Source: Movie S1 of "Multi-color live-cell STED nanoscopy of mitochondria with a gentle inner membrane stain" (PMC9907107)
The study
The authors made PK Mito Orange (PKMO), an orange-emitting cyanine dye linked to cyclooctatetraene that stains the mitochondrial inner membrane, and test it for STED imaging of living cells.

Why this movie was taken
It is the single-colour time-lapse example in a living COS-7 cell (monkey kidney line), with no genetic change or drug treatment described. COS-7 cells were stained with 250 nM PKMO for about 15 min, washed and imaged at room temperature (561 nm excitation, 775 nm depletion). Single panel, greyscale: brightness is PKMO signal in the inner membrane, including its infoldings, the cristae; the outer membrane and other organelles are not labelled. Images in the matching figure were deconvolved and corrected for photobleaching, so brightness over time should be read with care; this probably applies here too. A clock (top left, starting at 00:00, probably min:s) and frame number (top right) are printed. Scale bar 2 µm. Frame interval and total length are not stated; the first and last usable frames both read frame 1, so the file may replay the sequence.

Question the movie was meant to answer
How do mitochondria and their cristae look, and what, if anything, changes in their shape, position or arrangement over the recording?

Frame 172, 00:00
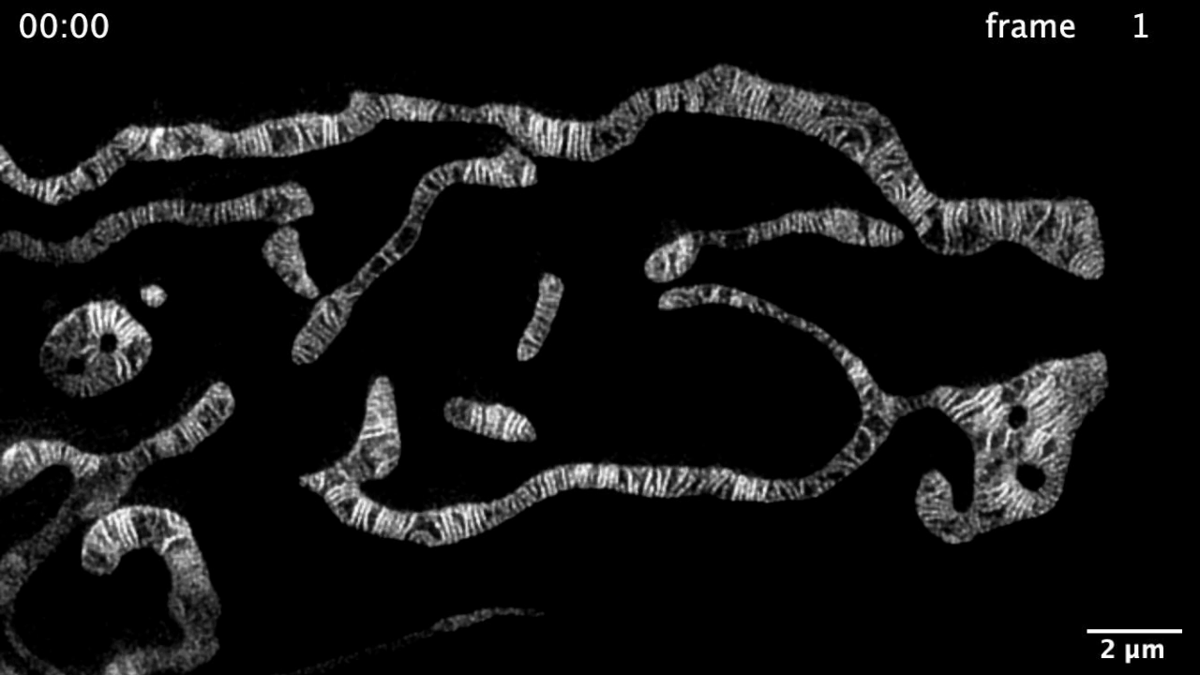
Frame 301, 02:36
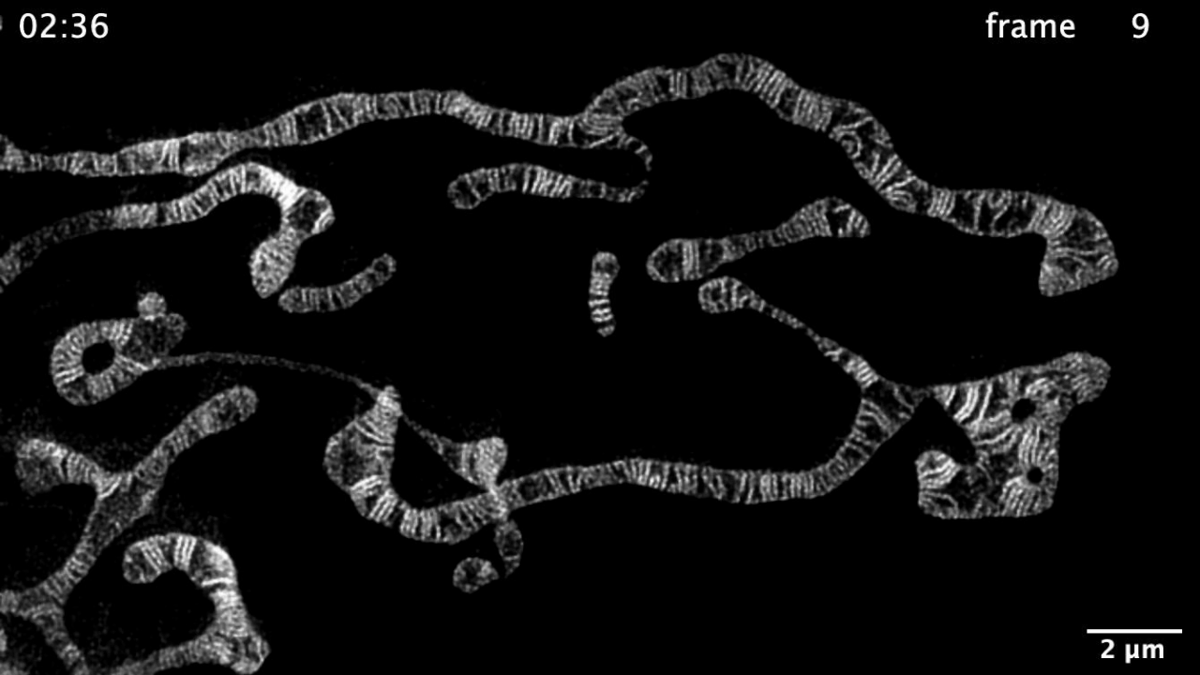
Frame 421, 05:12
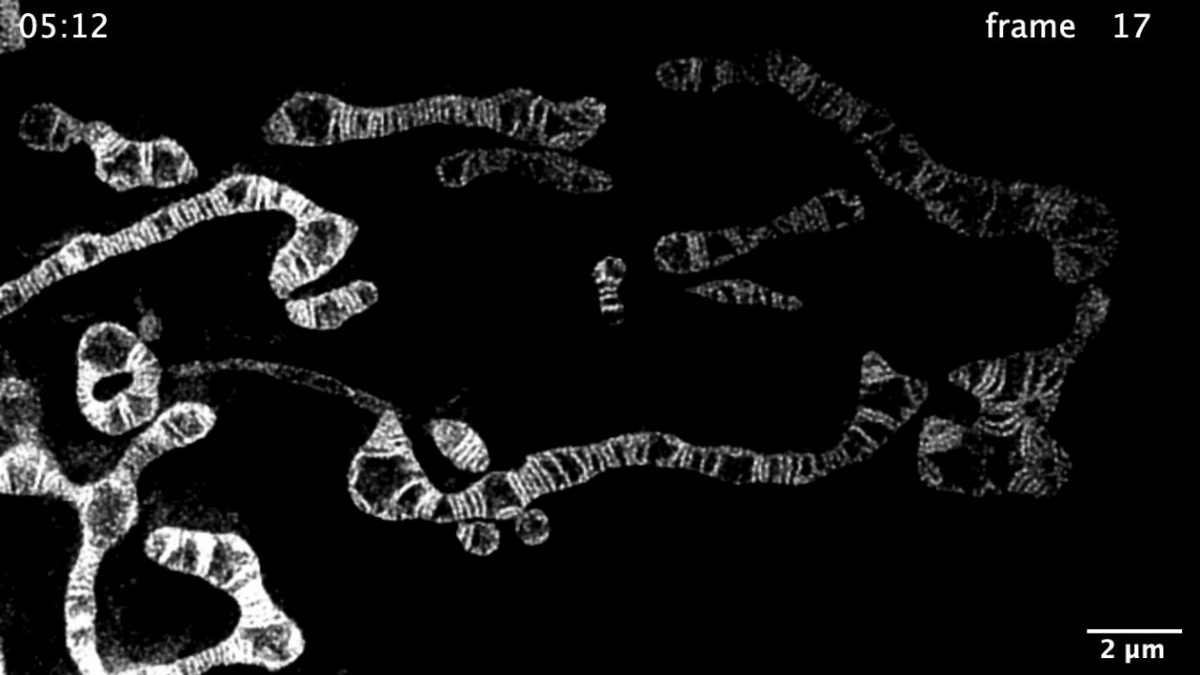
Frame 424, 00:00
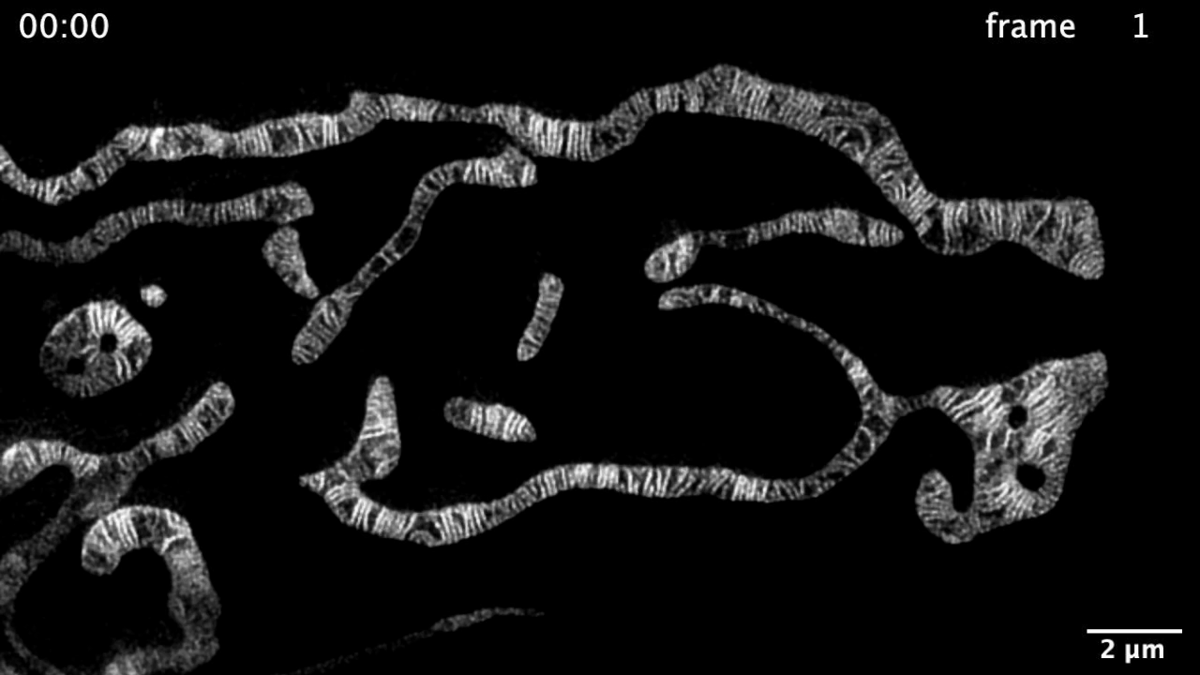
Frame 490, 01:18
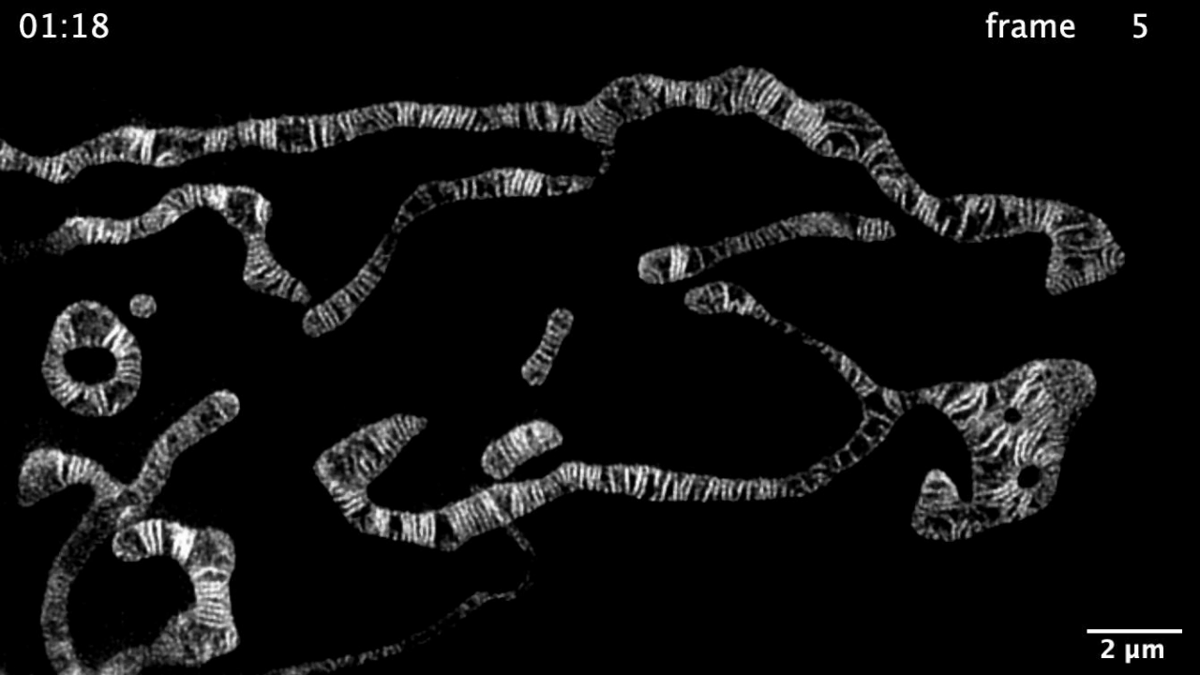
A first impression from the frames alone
A pocket with looped cristae appears beside the future break about three minutes before division. At 01:37 this stretch has a crista-poor pocket, and at 02:16 arc-shaped cristae border it. The nearby tubule narrows at 03:15, reopens at 03:34, narrows again at 03:54 and has parted by 04:52. The pocket therefore precedes the first constriction. Known: ER-linked division often occurs next to replicating nucleoids. Inference: local crista rearrangement could mark or weaken the site before DRP1-type squeezing. One case cannot exclude chance, because pockets are common.

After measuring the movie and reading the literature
One mitochondrion splits at an earlier waist
In one of five mitochondrial breaks followed in a single living cell, the split came at a slight waist already present in the first frame and lying between two pockets poor in inner folds, but such pockets are so common that random positions are often flanked the same way, so they do not mark the break.

First, the limits: Movie S1 carries no mtDNA, ER, DRP1 or outer-membrane label, so neither the contents of the pockets nor the cause of division can be tested. The pattern comes from one break, and counts speak against it being a rule.

The division is real. The upper tubule parts between 04:33 and 04:52, and both new ends retract and round up. A crista-poor pocket does lie left of the break, with arc-shaped cristae at 01:57-02:16. The neck narrows to about 270 nm at 03:15, reopens to about 460 nm, then pinches and parts.

The order the reader gave is wrong. The left pocket is visible by 00:19-00:39, and a clearer pocket lies on the other side from the first frame. Between them is a shallow waist, present at 00:00. It is in the narrowest 5% of the tracked tubule in 11 of 13 frames; at 01:37 and 02:55 it does not stand out. The pocket centre is 0.8-1.45 um away, more than a tubule width, and the loop cristae are in the bulge, not the neck.

Nor do pockets mark breaks. There are about 3-5 per 10 um. In the last frame before each of five breaks, none is closer to a pocket than random positions. Pockets on both sides occur at 1 of 5 breaks, against 27-42% of random positions within 1 um. One measurement favours the reader: a crista gap lay in the waist at 03:34, nearer than 75-97% of narrow sites, but this depends on detector settings. Five breaks in one cell cannot exclude a weak link.

The simplest account is division at an existing waist, with one nearby void kept at each new tip. That the voids hold nucleoids is inferred from HeLa Movie S3, where mtDNA is enriched in crista-poor areas, and one separation has mtDNA-filled pockets on both sides.

The source paper prints the general idea: Fig. S15 describes cristae remodelling before and during fission, Fig. 5B and the text place mtDNA between crista groups, and Fig. 2F appears to use another break of this movie. The nearest paper opened, PMC5472732, reports repeated reversible constriction at fixed sites before division. PMC6712041 and PMC11116397 cover nucleoids in voids and mtDNA at new tips. What remains is one more example. The images are single optical sections every 19.5 s, deconvolved and bleach-corrected. Ordinary finding; causal reading not supported.

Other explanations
(a) Crista rearrangement marks or weakens the site before squeezing (the reader's reading): about 6%. For: loop cristae at 01:57-02:16 precede the deep constriction; a crista gap lies in the waist at 03:34. Against: the waist is there at 00:00; the loops sit in the bulge about 1.4 um from the waist; 0 of 5 breaks stand out from random sites.

(b) The pockets themselves, as nucleoid sites, set where the tubule divides (mtDNA-linked division): about 12%. For: pockets on both sides here and once in S3. Against: 1 of 5 breaks in S1, within chance; no mtDNA label.

(c) Reversible inner-compartment constriction (CoMIC-like) or pearling, which can act together with the best explanation: about 25% as a contributor. For: narrow-reopen-narrow with bulging. Against: no outer-membrane label.

(d) Contact from the hooked tubule under the neck at 02:16-04:33: about 10% as a contributor. Not tested.

(e) Light stress over 17 STED frames: about 10% as a contributor. For: rounder, emptier bulbs late on. Against: authors show 33 frames with kept morphology and a 50-frame series; that series does round up and lose crista contrast by its later frames.

(f) Focus change imitating a gap: under 5%. The ends retract and round up.

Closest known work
Nearest, opened in passages: PMC5472732, repetitive and reversible inner-compartment constriction at spatially conserved sites, with bulging, before division. Same narrow-reopen-divide course; differs in matrix labels, mainly neurons, cristae not resolved. Left as new: only this single COS-7 example with resolved cristae, which shows no association beyond chance.
PMC9907107 (source, opened in passages and figures): Fig. S15 crista remodelling before and during fission; mtDNA in voids.
PMC6712041 (opened, passages): nucleoids occupy voids between crista groups; crista groups followed during a fission, HeLa STED. No paired pockets flanking a waist in the passages read.
PMC11116397 (opened, passages): mtDNA tends to lie at tips; replication followed by division leaves one copy at each new tip, filmed by spinning-disk.
PMC7382495 (opened, passages): STED of thin mitochondria forming bubbles, then separating.
PMC8610998 (abstract passage only): fission controls nucleoid distribution.
PMC5554545 (Lewis 2016): tried, not in the open collection; known only through citation.
PMC13605724 (search abstract only, not opened): membrane architecture at replicating nucleoids linked to fission.

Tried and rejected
First pocket detector: missed P1 in many frames; its distances are not used. Parameter scan: no output. Replaced by the detector of a check, checked on hand-marked pockets. Straightened profiles at 03:54 and 04:13: midline failed beside the hooked tubule; vertical widths there understate an oblique neck. P1 at 00:00 judged ambiguous. My own earlier idea that division between two pockets is a pattern was tested in a check and dropped: 1 of 5 breaks, no more than random sites.

